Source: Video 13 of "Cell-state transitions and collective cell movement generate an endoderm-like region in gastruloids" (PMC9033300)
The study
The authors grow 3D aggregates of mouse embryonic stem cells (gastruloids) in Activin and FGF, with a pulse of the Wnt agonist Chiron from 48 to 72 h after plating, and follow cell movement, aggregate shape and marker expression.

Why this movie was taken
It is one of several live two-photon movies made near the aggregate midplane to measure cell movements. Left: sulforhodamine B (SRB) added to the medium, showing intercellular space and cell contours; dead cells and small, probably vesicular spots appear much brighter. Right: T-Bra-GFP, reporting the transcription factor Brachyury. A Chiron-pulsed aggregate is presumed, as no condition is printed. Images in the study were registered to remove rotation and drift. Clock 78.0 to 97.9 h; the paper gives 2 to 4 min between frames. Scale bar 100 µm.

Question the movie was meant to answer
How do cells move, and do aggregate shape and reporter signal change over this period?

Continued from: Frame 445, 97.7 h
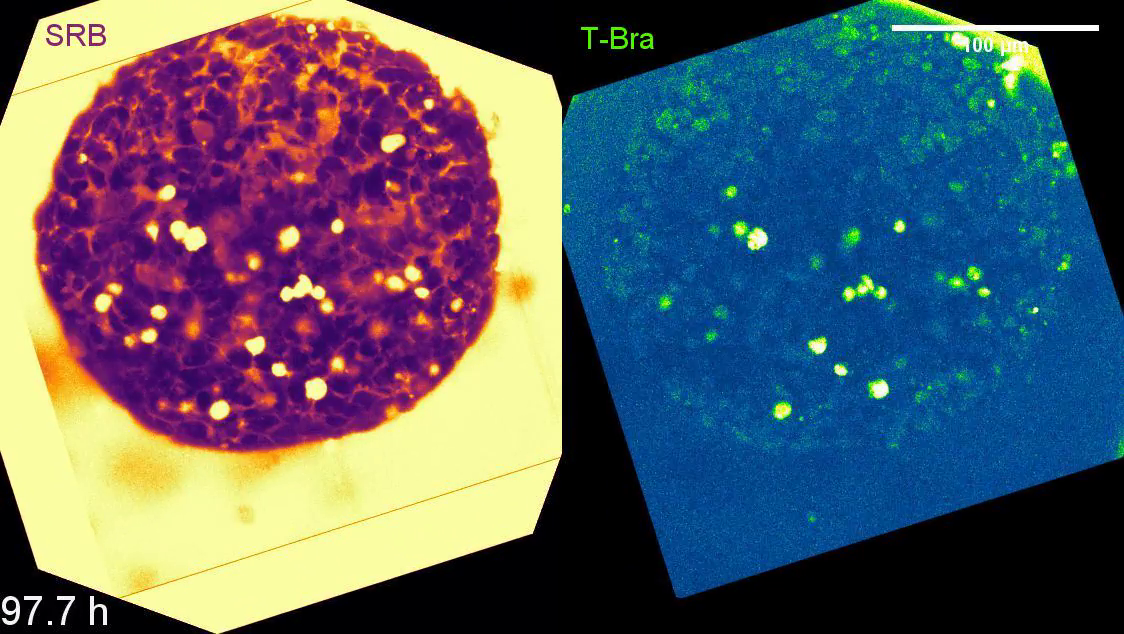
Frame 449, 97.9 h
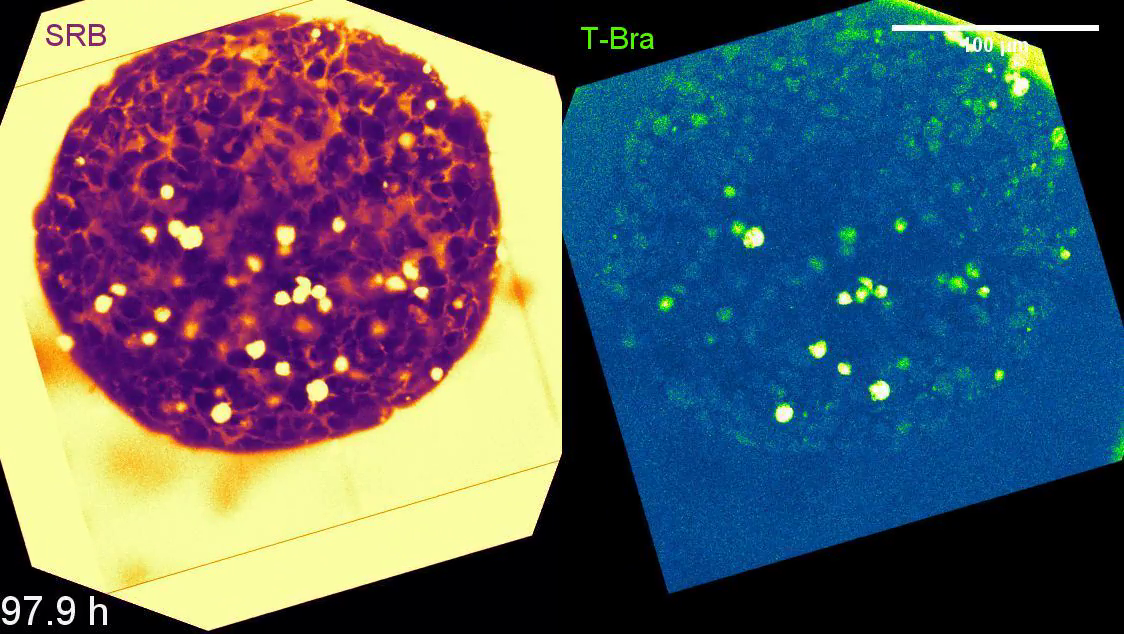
The head holds its compact, rounded form over these last minutes, with no new axis and no resumed flow. Its outline stays within about 1% of the previous size, and most central corpses shift only 1 to 2 µm, as expected for cohesive tissue near mechanical balance.

The tissue or focus still shifts in depth. A corpse near one flank of the cap slides about 6 µm outward as it dims, while two others brighten at opposite margins near the old neck, more likely entering the plane than newly dying. SRB-filled spaces in the cap also change shape between nearby sections, so my suggestion that packing is loosening there is uncertain. T-Bra-GFP stays faint in scattered peripheral nuclei and nearly absent from the core, with no sign of reactivation.

Over 20 h, uneven T-Bra was present from the start, its polarity sharpened together with counterflow and slow lengthening, and necking came later. Fate and mechanics are therefore probably coupled, but the movie does not show which leads. Whether the T-Bra-high trunk detached or tilted away remains unresolved.

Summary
This gastruloid of mouse embryonic stem cells, given signals from the medium without an imposed axis, breaks symmetry and builds two domains. At 78.0 h it is a near-round ball, about 180 µm across, with T-Bra-GFP in most cells but unevenly. By 80.5 h the reporter has faded faster at the dead-cell-rich pole, probably because transcription falls there while GFP decays. Over the same hours corpses, serving as tracers, already move toward that pole along the flanks and away from it in the core, so tissue probably recirculates. The body lengthens slowly from the start and faster from about 83.3 h. A notch from 85.0 h and a second by about 87 h divide it into a rounded T-Bra-low head and a narrower T-Bra-high trunk by 88.0 h. Differences in tension or adhesion between the populations could drive flow and necking, but neither was measured. The neck thins quickly from 91.4 h, and the trunk is lost from the section at 94.0 h, by tilting or detachment. The head then rounds up, its flow weakens, and T-Bra-GFP is faint by 97.9 h.

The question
The movie answers partly. Shape and reporter clearly change: the near-round, broadly T-Bra-positive aggregate at 78.0 h has lengthened from a length-to-width ratio of about 1.0 to at least 1.13 by 84.5 h, and has a T-Bra-low head and T-Bra-high trunk at 88.0 h. Reporter asymmetry, counterflow and slow lengthening develop together, so the order does not reveal a cause; only necking is clearly later. Movement is supported less directly. Corpse displacements from 78.0 to 92.7 h indicate counterflow, yet living cells were not tracked, and movement in depth is missed. After 94.0 h the frames, including 95.2 and 97.9 h, show only the head, so they cannot report whole-aggregate shape. Bleaching and depth make the overall fading less certain than the polarity.

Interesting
1. A corpse-free cap of living cells thickens from about 20 to 75 µm between about 80.5 and 90 h. Flank flow may deliver cells to the head pole, although local proliferation or changing depth could contribute. Moderate confidence. Test: track mosaic nuclear labels in 3D while imaging divisions, then inhibit myosin.

2. Cells near the waist lie stretched across the axis at 88.0 h, and later toward the cleft. They could be intercalating, contracting or being compressed. The stretching is fairly certain, its cause is not. Test: follow membrane-labelled neighbours, image active myosin and cut junctions by laser to measure tension.

3. SRB-filled spaces in the head look wider at 95.2 and 97.9 h than at 78.0 h. Head cells may be loosening into mesenchyme as T-Bra falls, but section depth or dye accumulation could mimic this. Low confidence. Test: measure intercellular volume in 3D at matched depths, and stain for E-cadherin, N-cadherin and mesoderm markers.

